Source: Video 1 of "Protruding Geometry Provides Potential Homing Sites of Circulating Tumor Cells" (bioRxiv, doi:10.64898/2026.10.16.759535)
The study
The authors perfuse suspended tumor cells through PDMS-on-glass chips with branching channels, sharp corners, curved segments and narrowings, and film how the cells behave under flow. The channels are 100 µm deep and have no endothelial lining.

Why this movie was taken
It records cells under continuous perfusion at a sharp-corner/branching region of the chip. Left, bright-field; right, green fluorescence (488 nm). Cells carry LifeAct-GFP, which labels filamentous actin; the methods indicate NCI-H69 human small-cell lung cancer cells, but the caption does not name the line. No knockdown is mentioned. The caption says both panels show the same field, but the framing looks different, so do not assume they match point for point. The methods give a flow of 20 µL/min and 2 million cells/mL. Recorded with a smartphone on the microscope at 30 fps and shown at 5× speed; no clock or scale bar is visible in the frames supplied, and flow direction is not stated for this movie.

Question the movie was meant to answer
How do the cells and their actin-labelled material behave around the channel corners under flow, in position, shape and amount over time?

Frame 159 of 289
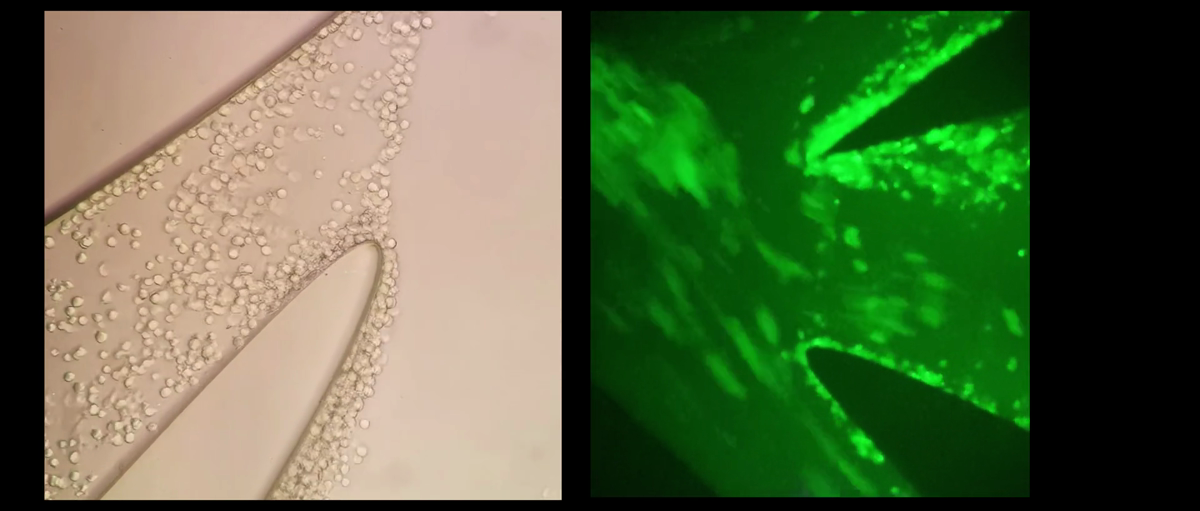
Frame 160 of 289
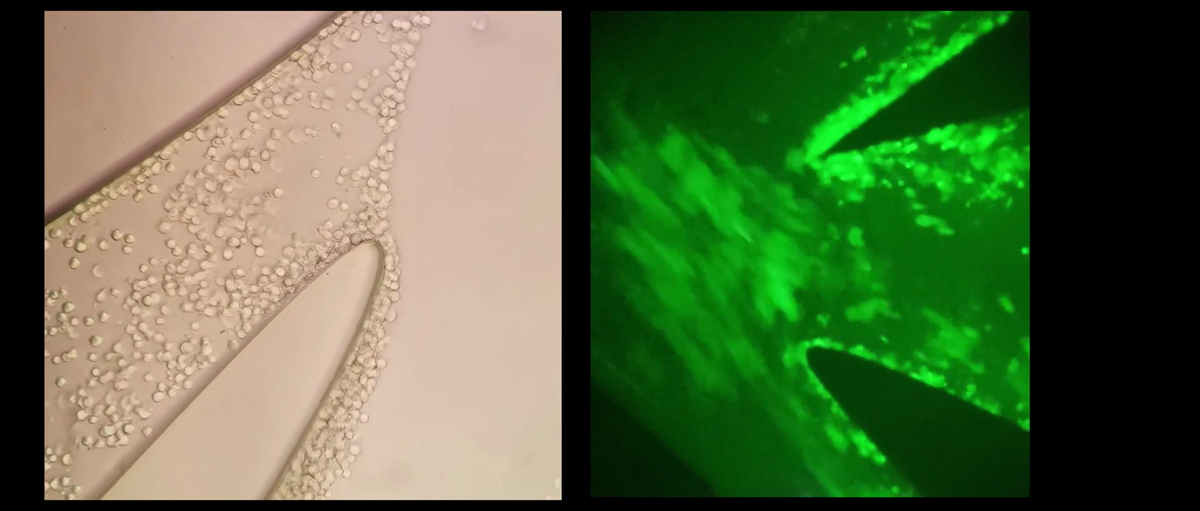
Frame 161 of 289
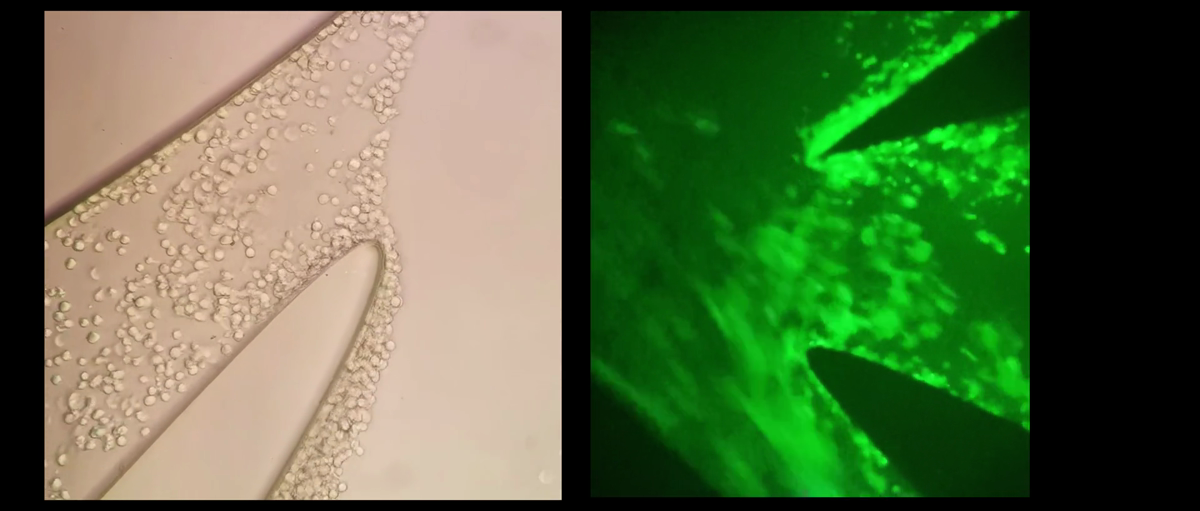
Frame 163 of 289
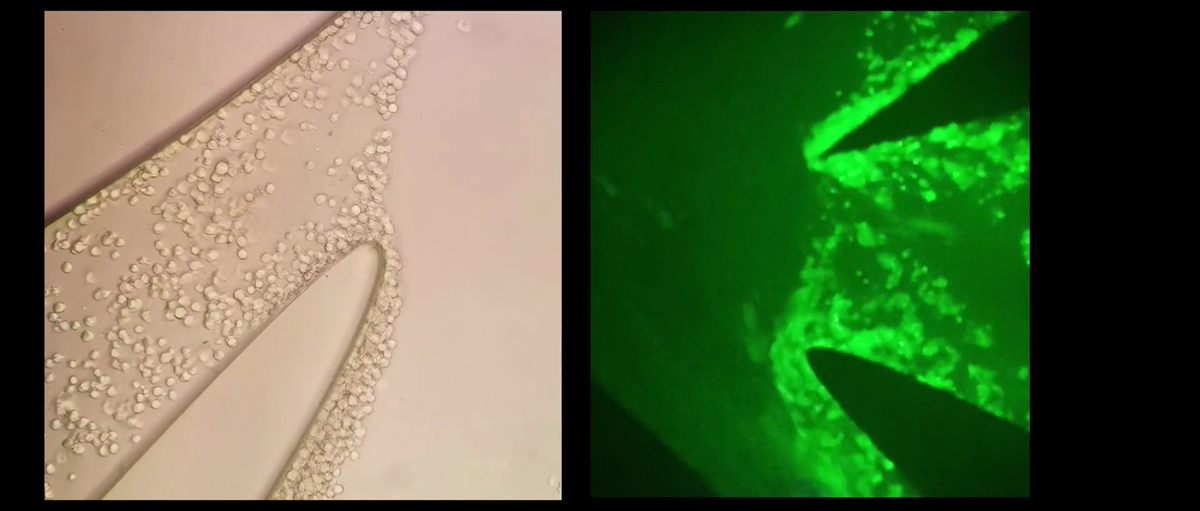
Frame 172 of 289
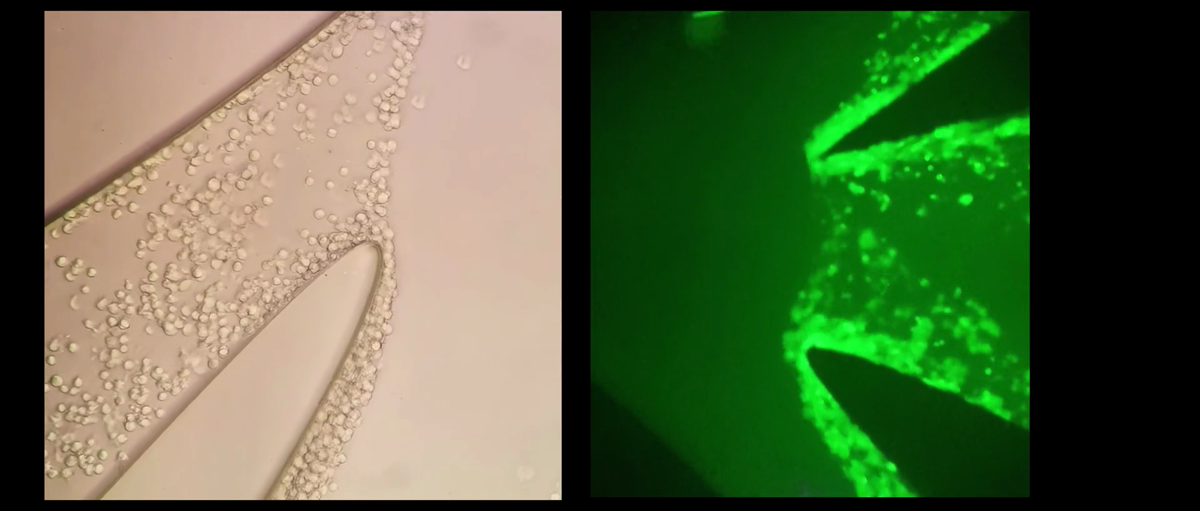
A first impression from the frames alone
Chain of cells looks like the free edge of a sheet carrying the branch cells. Seen: well-separated rounded cells fill the branch, and a narrow chain running upstream from the tip bounds them with clear lumen beyond. The chain thins, refills, broadens (239-244) and bows into the lumen (289), while branch cells move together and largely keep their order. Inference: the chain may be the thickened edge of a compliant, transparent film caught on the tip, with cells embedded in or stuck to it. A dividing streamline between stagnant and fast flow could also make this edge, but then must retain a one-to-few-cell-wide row for over a hundred frames.

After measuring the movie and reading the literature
A held strand of cells, sheet not shown
A string of tumour cells stays next to the tip of a channel divider for half the movie while the cells beside it drift two to four times faster, so the two do not move as one stiff sheet; what holds the string is untested.

Two tests that would decide the matter are missing: no tracer was followed across the chain (0 of 9 moving specks), and the dividing streamline was not simulated. Chain cells also could not be matched across the two fast steps.

The chain itself is real. It appears in two or three frames when a burst of cells arrives and a chain is present to the end. In the quiet stretch from frame 162 its patches stay recognisable above all unrelated comparisons in 3 of 4 rows after 35 frames, which argues against cells freely streaming along a dividing line. From frame 250 the same test finds nothing at lags of 5-10 frames, so the claim of retention is limited to the earlier part.

The chain bows. In the last frame its edge moves about 40 px far from the tip and 12 px beside it, as a line held at the tip would. The other measured step, near 205, shows no clean gradient, because captured cells redefine the edge. After it the edge creeps back over about 25 frames. Whether elasticity or returning flow drives this is untested.

The claim that the chain edges a sheet carrying the branch cells is not shown. Branch cells are two to four times faster in 4 of 4 windows, and their spacing changes more in 3 of 4. Against this, sideways motion of chain and branch is correlated, possibly through camera jitter. Specks give no verdict: 3 of 9 move at nearly the speed of neighbouring cells, but 6 of 9 outrun them, so some branch cells lag the fluid by rolling, by depth, or by being tethered. A soft, shearing film remains possible. The lumen is not clear either: defocused cells creep beyond the chain and some join it.

Cells arrive in bursts, and between bursts lumen cells also creep. Fast flow beside a stagnant branch is therefore not established.

No comparable chain was seen in 0 of 3 other movies, none of which repeats this geometry, cell line and zoom.

The source paper's Figure 3A appears to present this scene, with an arrow at the chain, as stretching and recoil of a cell-catching network. Figures 1 and 5 were not opened. Bacterial flocs caught on pillars and sheared into streamers are the nearest physical relative opened. What is added is small: in this one movie the strand and the cells beside it move at different speeds. Beads and a DNA or matrix dye would settle what holds the strand.

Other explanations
1. One transparent film carrying chain and branch cells (about 0.2). For: correlated x-motion, most specks outrun cells as if cells were held back, smooth border at 264-282. Against: 2-4 fold speed difference in 4 of 4 windows, spacing change in 3 of 4. A soft film that shears is not excluded; no film is visible without cells. 2. Near-stopped flow with cells resting or rolling on glass, the chain being a deposited line shifted by pump pulses and tubing rebound (about 0.2). For: arrivals cluster at 145-146, 155, 200, 232-237 and lumen cells also creep between bursts, so fast lumen against stagnant branch is not established. Against: chain slower than nearby cells. 3. Cells freely exchanging along a dividing streamline (about 0.1). Against: retention in 162-200. The failure of matching from 250 leaves this open later, and the line may set the strand's position. 4. Splice or camera shift: most shifts are at most 3.5 px, left edge -6 to +4; dropped frames cannot be excluded.

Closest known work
Source preprint 10.64898/2026.10.16.759535 (opened): what appears to be the same scene and a stretch-recoil network claim. Left as new: only the measurement that the strand and branch cells move at different speeds. PMC4538384 (passages opened): bacterial flocs stick to micropillars in creeping flow and are sheared in under a second into elastic, then viscous, streamers; same catching and compliance, but bacteria and pillars. PMC4997318 and PMC10710452 (abstracts only): streamer deformation; DNA in streamer matrix. Four searches gave no tumour-cell equivalent; coverage limited.

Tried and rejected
Edge detection first failed on the panel border, redone. Interior-mark registration was unreliable, replaced by outline profiles. Recoil law is unsettled: in 205-231 a line fits better than an exponential in 3 of 3 rows, after 239 the exponential fits better in 3 of 3 (fitted time 1.3-6.7 frames, confounded by cells joining), and in 148-160 they tie. Long-range matching across the steps kept 51 of 884 and 39 of 769 patches with scattered vectors and was discarded. Of 21 speck tracks, 12 moved under 12 px and were dropped. Green panel not used: different framing.

